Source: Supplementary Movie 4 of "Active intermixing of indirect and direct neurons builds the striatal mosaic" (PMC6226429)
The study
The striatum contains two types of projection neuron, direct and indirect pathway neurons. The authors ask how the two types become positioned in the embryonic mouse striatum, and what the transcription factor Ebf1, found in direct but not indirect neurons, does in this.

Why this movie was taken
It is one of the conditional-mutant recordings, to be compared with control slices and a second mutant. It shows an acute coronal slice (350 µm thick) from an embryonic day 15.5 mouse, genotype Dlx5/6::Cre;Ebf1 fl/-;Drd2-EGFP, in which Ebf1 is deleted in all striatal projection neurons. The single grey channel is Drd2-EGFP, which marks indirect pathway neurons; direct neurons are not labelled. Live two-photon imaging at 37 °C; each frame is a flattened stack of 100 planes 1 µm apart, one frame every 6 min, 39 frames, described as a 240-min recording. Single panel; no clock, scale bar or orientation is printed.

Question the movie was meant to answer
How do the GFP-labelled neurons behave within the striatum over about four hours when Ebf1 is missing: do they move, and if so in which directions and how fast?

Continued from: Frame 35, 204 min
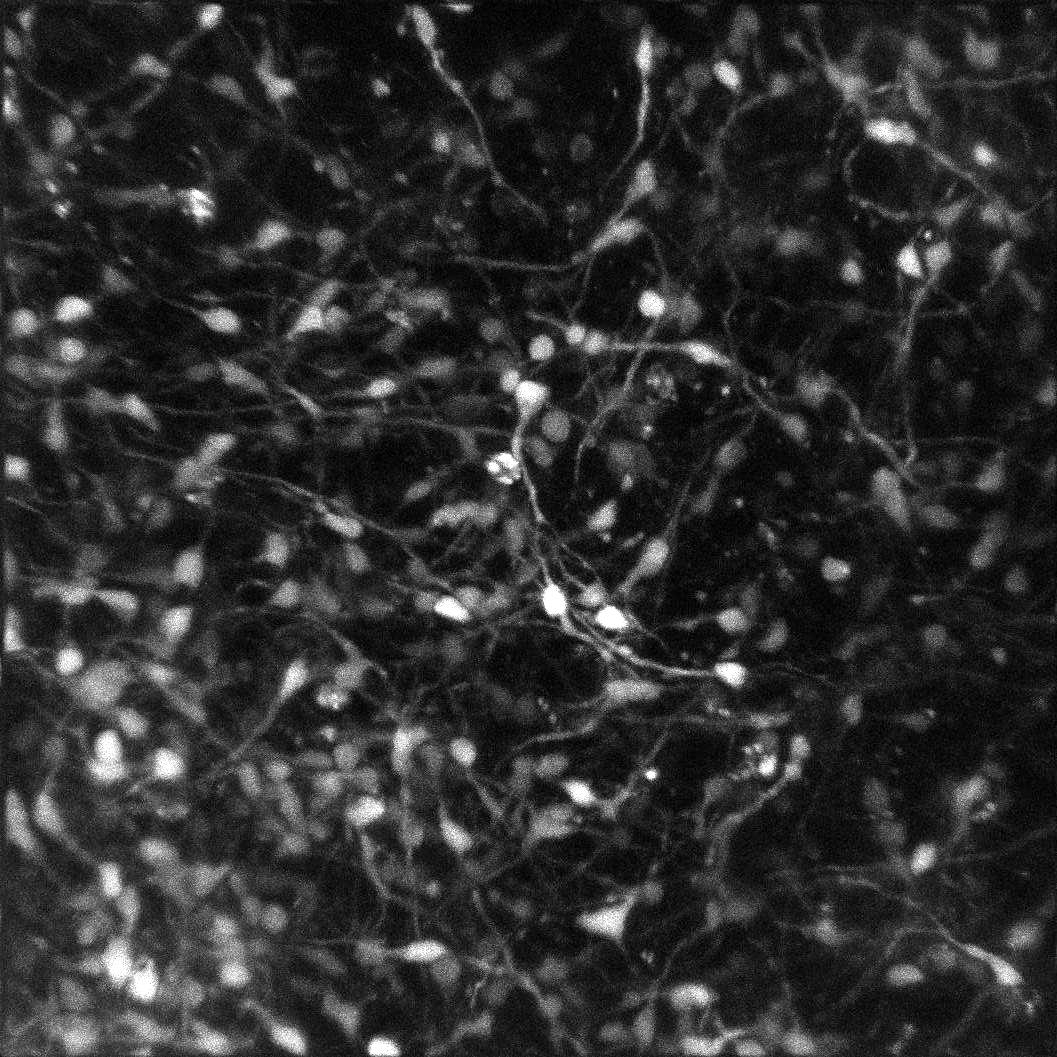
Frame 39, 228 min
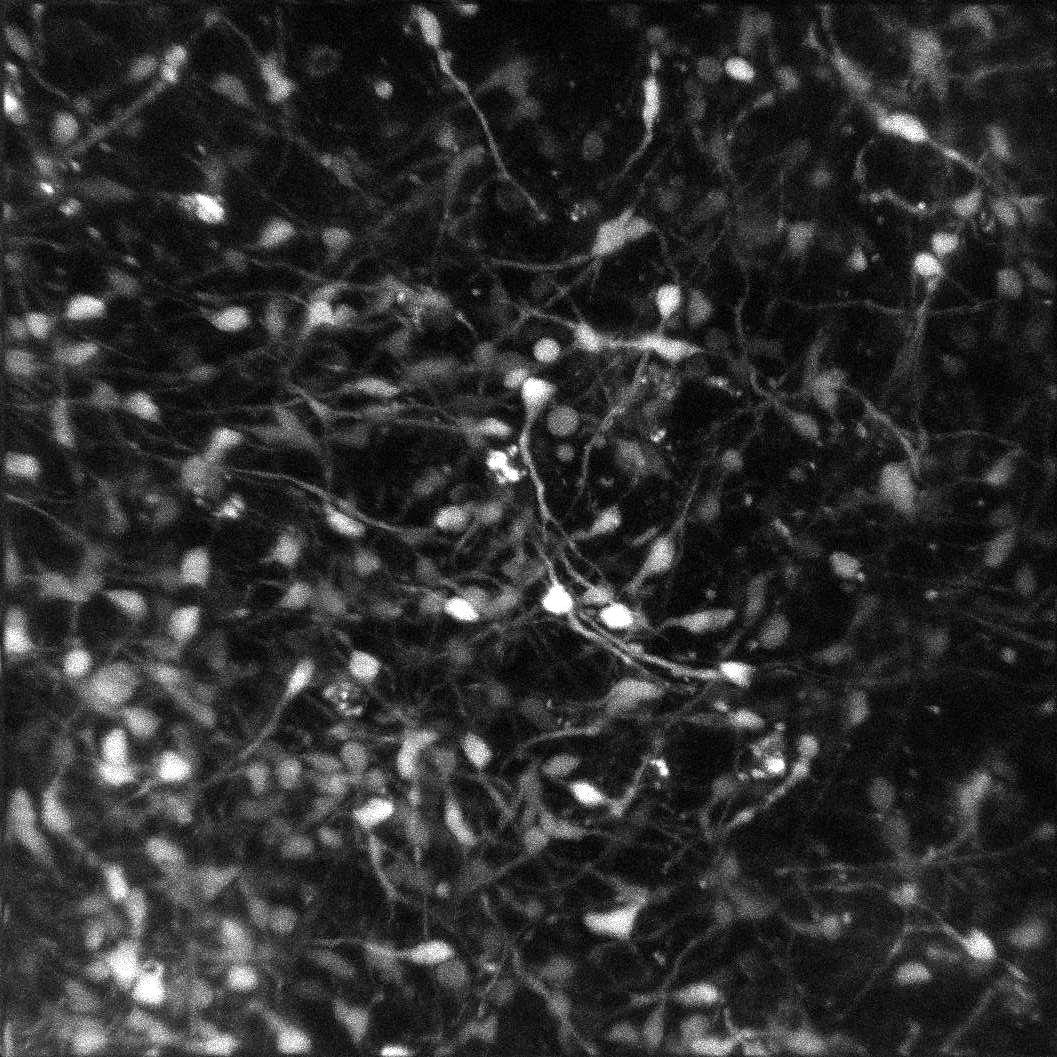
Without Ebf1, indirect pathway neurons are still stepping in this final interval, so their migratory machinery remains active for nearly four hours. Near the top edge, one neuron holds until 216 min and has descended its process by over a body length by 222, leaving a thin tail, while a dimmer one, already stretched by 216, gathers down and left. Above the knot, the neuron on the arching process thickens into a bar by 216 and carries its soma left by 228. It has been stepping along this one process since about 72 min, some eight body lengths in all, so steps do follow in series. Left of the knot, an elongated neuron becomes compact at its left end by 228. Near the lower right, one soma draws up its process as its neighbour steps down.

The knot stays parked, but a long-still neuron beside it stretches toward it from 222. The granular clusters persist and change shape, favouring debris or phagocytes over migrating neurons.

Overall, motility is intermittent and multidirectional, with only a weak lean: about 60% of the larger displacements point toward the crowded corner's half. Set beside the two control slices, the neurons here are less mobile: about one in six followed for an hour or more ends over a body length from its start, against more than one in three. That fits slower migration without Ebf1, though one slice cannot prove it.

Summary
Indirect pathway neurons, marked by Drd2-EGFP, move through this Ebf1-deficient striatum by extending a leading process and then drawing the soma along it, mostly in abrupt steps separated by long pauses. At 0 min they are dispersed, with processes pointing many ways. Some step within the first 6 min, others only after an hour or more. A stepping soma typically stretches into a bar and becomes compact further along, which fits nucleokinesis, although neither nucleus nor cytoskeleton is labelled; a few, such as one at 30–54 min, glide about three body lengths with little pause. By 84 min neurons step in opposing directions, and by 114 min two cells approach each other along what looks like one bundle. One neuron steps in series along a single process from about 72 to 228 min. A neuron near the lower edge, parked behind a branched front, moves into it at 156–162 min and steps on by 198. The knot and bundle are nearly parked from 174 to 228 min, while cells elsewhere still step. Many neurons with long processes show only the slice's shared drift. Fluorescent granular clusters build up from about 66 min.

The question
Labelled neurons clearly move without Ebf1: steps appear by 6 min and continue at 216–228 min. Headings are mixed, best shown at 72–84, 90–102 and 162–174 min. After removing drift there is a weak lean, with about 60% of the larger displacements toward the half of the field holding the crowded corner; without orientation it cannot be given an anatomical name, and movement in depth is flattened. Fast steps cover about one to two and a half body lengths in 6–12 min. If a soma is about 10 µm long, that is very roughly 50–200 µm/h during a step. The neuron that travels furthest among those followed by eye covers about eight body lengths in 160 min, near 30 µm/h with pauses included; most cells average far less. The same tracking in two control slices finds more movement: about 17% of neurons here end more than a body length from where they started, against 38% and 34% in controls, and large 6-min displacements are about half as frequent. Control neurons also step in many directions. Reduced mobility with direction still mixed therefore fits Ebf1 loss, probably acting through altered direct-neuron neighbours, but one slice per movie, differing regions and brightness, and no scale bar leave the size of the effect and true speed unresolved.

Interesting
First, opposing neurons appear to use one process bundle at 90–114 min, then stay parked beside it through 228 min. Neighbours' processes may serve as a track, and contact may stop cells. Confidence is low to moderate, since projection can overlay depths. Inspecting the original planes, sparse two-colour labelling and blocking adhesion molecules would test it.

Second, granular bodies accumulate: none is obvious at 0 min, dim bodies below and right of the knot gain granules from 66 to 84 min and look ring-like by 96–114 min, and several are present at 174 and 228 min. Small bright spots across the field roughly double after about 114 min. They could be dying neurons or microglia holding GFP debris, caused by slicing, imaging or the mutation. I am confident they increase, but not of their identity. Caspase-3 and Iba1 staining, with control and unimaged slices, would separate these.

Third, in the neuron that steps in series, the process thickens ahead of the waiting soma at 132–144 min before the soma moves into it. In migrating cortical interneurons a swelling of the leading process precedes each soma step and receives the centrosome (PMC7642122), so the same cycle may run here. Confidence is moderate for the sequence in this cell, low for the mechanism. Centrosome and nuclear reporters, imaged faster, would test it.

